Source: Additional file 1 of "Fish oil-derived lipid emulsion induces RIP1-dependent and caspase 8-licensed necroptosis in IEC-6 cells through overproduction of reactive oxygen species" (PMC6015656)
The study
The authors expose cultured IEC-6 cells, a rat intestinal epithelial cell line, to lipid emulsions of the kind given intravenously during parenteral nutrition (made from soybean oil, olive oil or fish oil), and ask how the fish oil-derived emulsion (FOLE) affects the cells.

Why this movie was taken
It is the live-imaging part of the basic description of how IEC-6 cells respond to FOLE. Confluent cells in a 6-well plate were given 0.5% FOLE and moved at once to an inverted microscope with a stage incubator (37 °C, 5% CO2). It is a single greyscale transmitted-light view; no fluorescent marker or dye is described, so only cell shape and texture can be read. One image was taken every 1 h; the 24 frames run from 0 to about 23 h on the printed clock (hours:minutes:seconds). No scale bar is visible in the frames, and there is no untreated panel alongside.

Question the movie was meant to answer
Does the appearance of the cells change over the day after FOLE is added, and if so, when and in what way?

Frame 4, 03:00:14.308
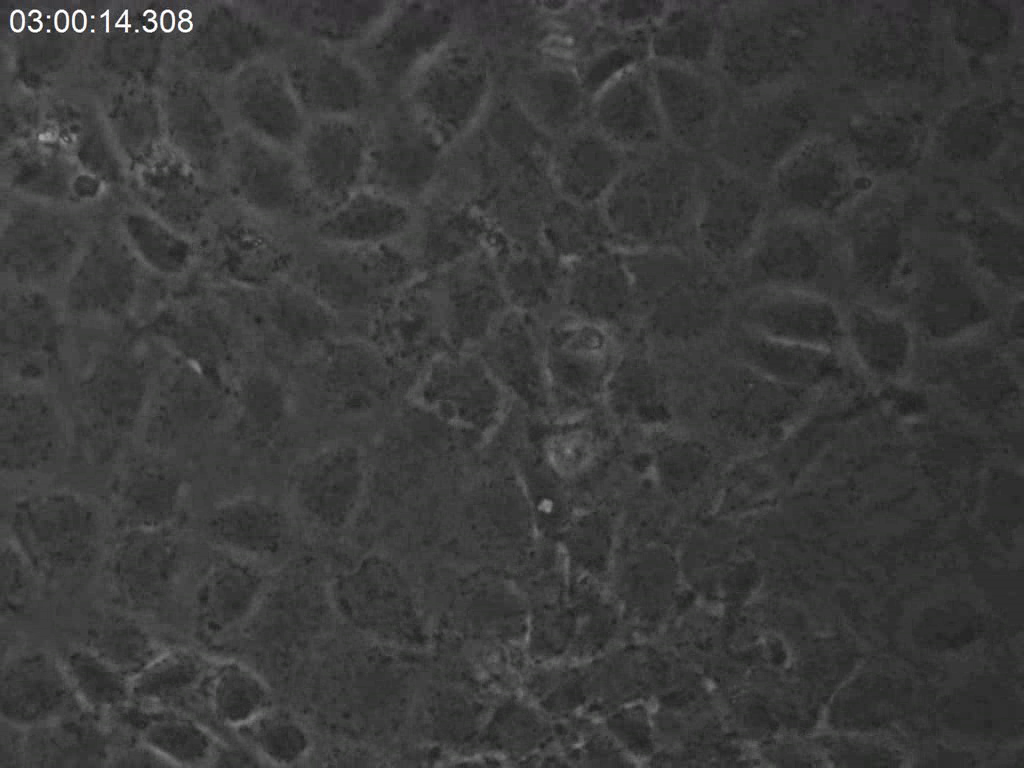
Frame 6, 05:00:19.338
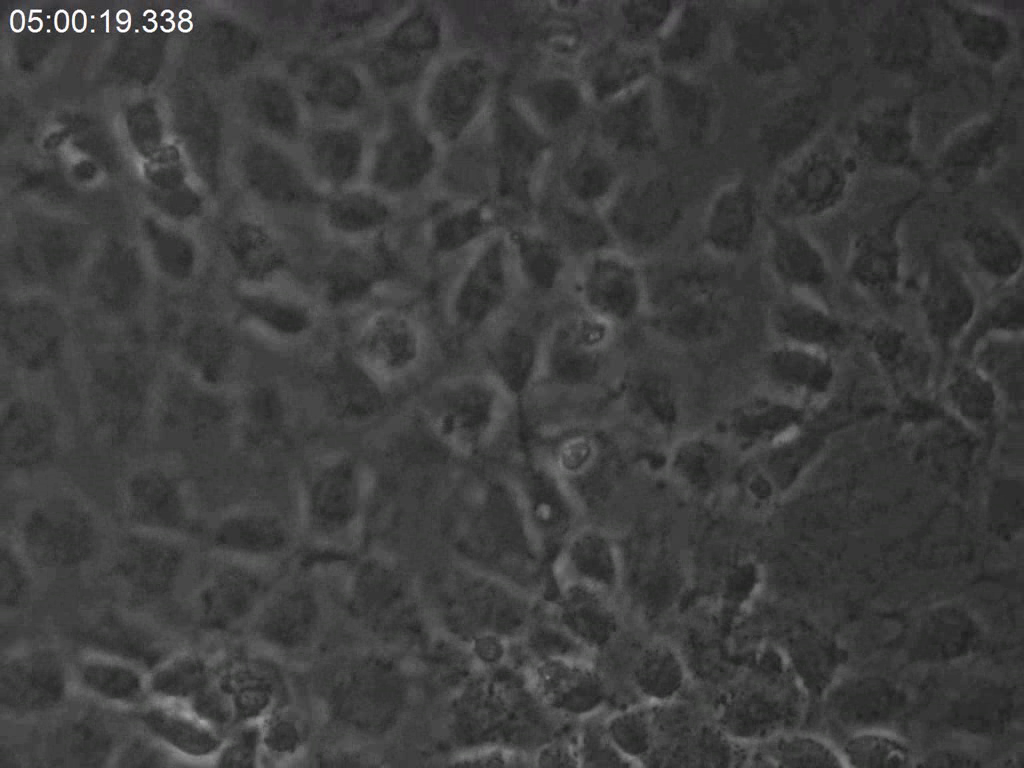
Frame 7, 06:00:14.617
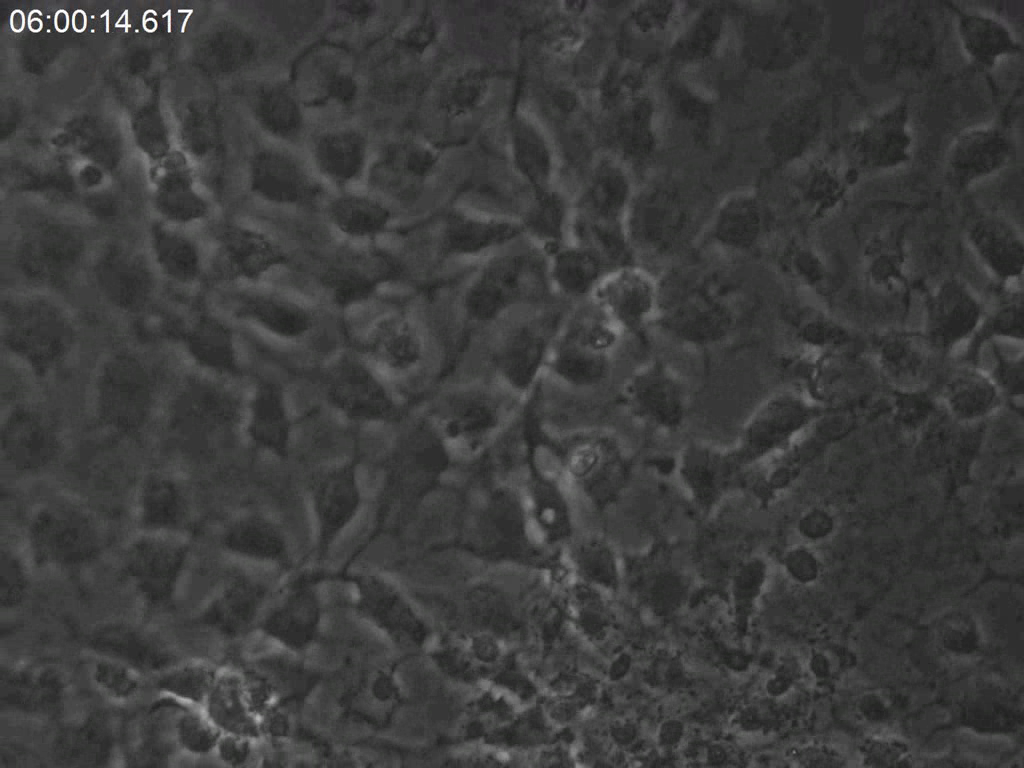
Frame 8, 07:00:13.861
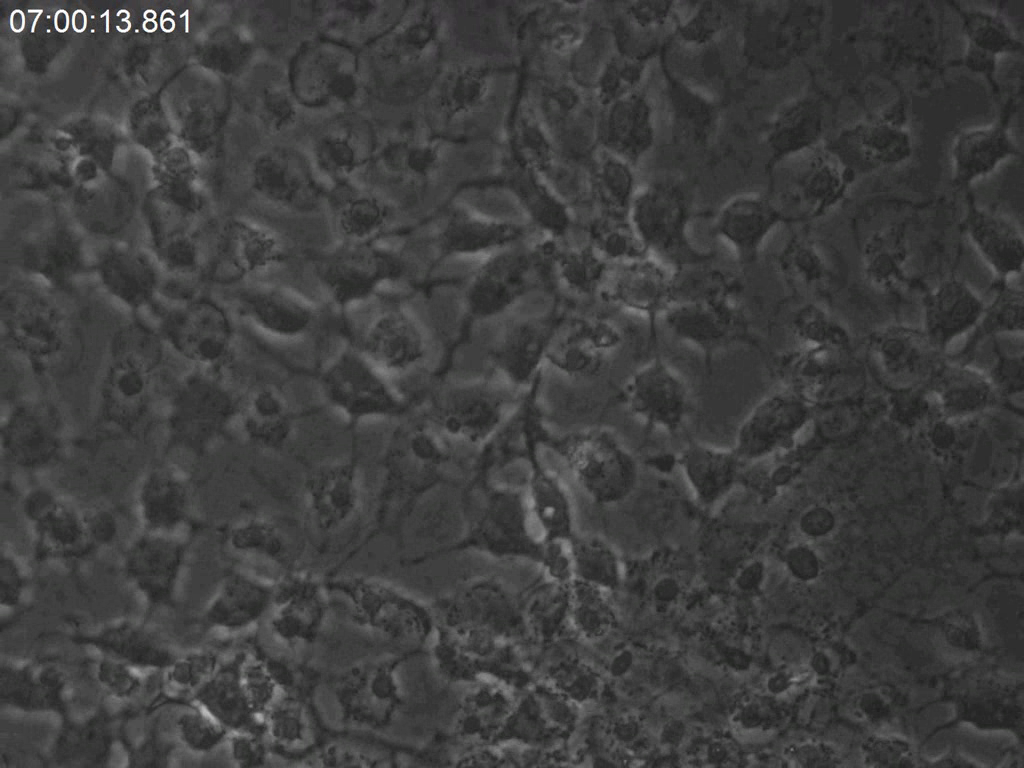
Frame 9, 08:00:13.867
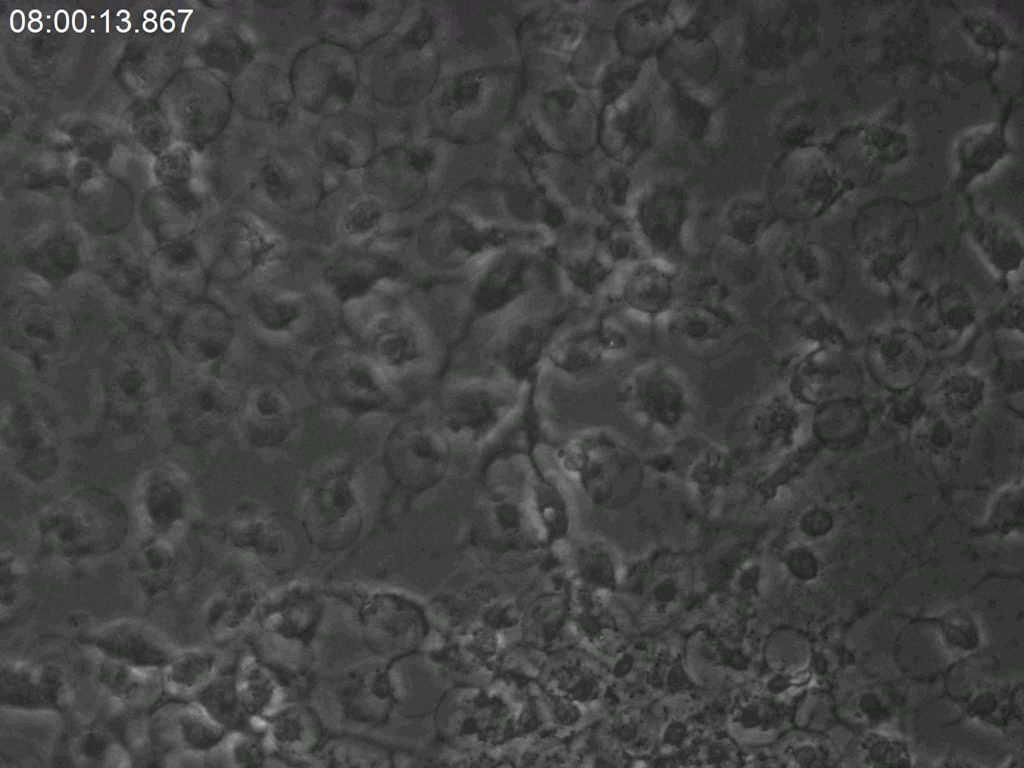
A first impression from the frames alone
A silent period of several hours, then near-synchronous collapse of the sheet. Seen: cells stay attached, flat and mobile through 3 h, tighten in patches at 4 h and widely at 5 h, and lose bodies or start to balloon from 6 h. By 8 h most cells are affected. Inference: a long latency followed by failure in a few hours looks more like a threshold being crossed (antioxidant or membrane-repair reserve used up, or peroxidation becoming self-propagating) than steady dose-proportional damage or immediate detergent lysis. Slow failure of stage gas, temperature or humidity would also give a delayed, shared onset, and there is no untreated well.

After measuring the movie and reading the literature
Gut cells die hours after fish-oil emulsion
After a fish-oil emulsion is added, a rat gut cell sheet stays attached for about four hours, then rounds up, and most sampled cells look dead or ballooned by eight hours; the source paper already reports and plots this timing.

Two limits first. No control movie exists, and the tests that a threshold needs (peroxidation sensing in single cells, antioxidant rescue, imaging by the minute) cannot be run on these frames.

What is seen matches the first reader. After 0.5% fish-oil emulsion the epithelial cells stay attached and mostly flat to about 3-4 h, round up at 4-5 h, and from 6 h become bare nuclei with granular debris or clear balloons. In 32 cells that I could follow and scored by eye, none had failed by 5 h, 8 had at 6 h, 20 by 7 h and 25 by 8 h; 7 of 32 still looked intact. The sample is not random and the scoring was unblinded. Motion also stops: 17 of 70 image tiles are still between 5 and 6 h, 42 between 7 and 8 h, and 66 between 9 and 10 h. Deliberate recompression or blur hardly changes this measure, so the transition is real.

Two words need narrowing. 'Near-synchronous' means spread over at least three hours. 'Silent' is doubtful: dark granules increase from 0 to 4 h, though compression and focus weaken that count, and the paper finds RIP1-RIP3 association at 2 h and about five-fold oxidant signal at 3 h.

The timing is the paper's own result. Its abstract and Results place death at 4-8 h and cite this movie for rapid change at 6 h. Figure 1c plots viability flat to 4 h, near 80% at 6 h, 40% at 8 h and under 20% at 12 h, with untreated wells rising. That makes stage failure unlikely as the main cause. The same panel answers the dose question: 1% acts earlier, and 0.25% spares about 80%.

A threshold is inference. For it: the dose-dependent delay, low-dose sparing, and caspase-8 activity that holds to 4 h and then falls. Against it: shape change in 28 of 70 tiles at 4 h, a climb over several hours, and scattered failure times, all of which accumulating damage would also give. Spread as a wave is unsupported, but a one-hour crossing would usually be missed, and weak local clustering remains.

The nearest opened paper beyond the source reports delayed, ferrostatin-sensitive killing of tumour cells by DHA; oxidant thresholds are known after erastin. Only the small cell-by-cell timing count is added here. Observation confirmed, mechanism partly supported, novelty low.

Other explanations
1. Gradual accumulating damage without a switch: fits the 4-5 h climb and the spread of failure times. About 43% against the threshold form.
2. Stage gas, temperature or humidity failure as main cause: the movie cannot exclude it, but plate-reader CCK-8 shows the same 4-8 h fall while untreated wells stay viable. About 4%.
3. Immediate detergent-like lysis: 0 of 32 sampled cells failed by 5 h. About 2% at this dose; 1% FOLE acts earlier and is not helped by Nec-1, so non-specific necrosis at high dose remains possible.
4. Spreading death wave: no planar gradient in freeze time (R2 0.002, p 0.95), with power 77% for a 2-h crossing and 30% for a 1-h crossing. For it, weak local clustering (Moran 0.21, p 0.0035; 0.12, p 0.08; 0.14, p 0.04 at three cutoffs) and early debris at the lower centre. The field is about 350 µm wide by my reading of the figure bar, so a wave at the published 5.5 µm/min would cross in about 1 h and is not excluded. About 7%.
5. Focus or compression artefact: rejected for the collapse, still possible for part of the granule rise.

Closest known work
Nearest: PMC6015656 (source, opened): same cells, movie, latency, dose effect and collapse window; differs only in naming necroptosis with ROS instead of a threshold. What is left as new is a small cell-by-cell timing count, not a new phenomenon.
PMC12078387 (passages opened): DHA kills Du145 cells from about 10-12 h and PC-3 from about 26 h, reduced by ferrostatin-1. Same: delayed omega-3 killing. Differs: free DHA, cancer cells, later onset.
PMC4339234 (passages opened): Omegaven, not soybean emulsion, raises apoptosis and necrosis in aortic endothelial cells at 24 h; Oil Red O lipid droplets; no onset timing.
PMC9320111 (passages opened): Omegaven reorganises endothelial sheets within 2 h and causes detachment; different cells and readout.
PMC11639682 (passages opened; speed from abstract): ROS threshold and ferroptotic waves in erastin-treated cells; the threshold idea in another system.
PMC12450627 (abstract opening only): DHA/EPA worsen hypoxia-induced ferroptosis in gut mucosa.

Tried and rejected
Travelling front: no gradient, limited power for a fast wave. Codec and defocus as the cause of low early matching: rejected. Whole-frame correlation as an arrest measure: dropped, stage shifts of up to about 8 px lower it. Granule count as a lipid-droplet readout: not relied on, since it drops in the defocused frame 6 and tracks compression. 'Most cells by 8 h' checked by cell scoring: holds, 25 of 32, but 7 of 32 oppose strict synchrony. Searches for antioxidant rescue of emulsion-treated cells found no closer match.

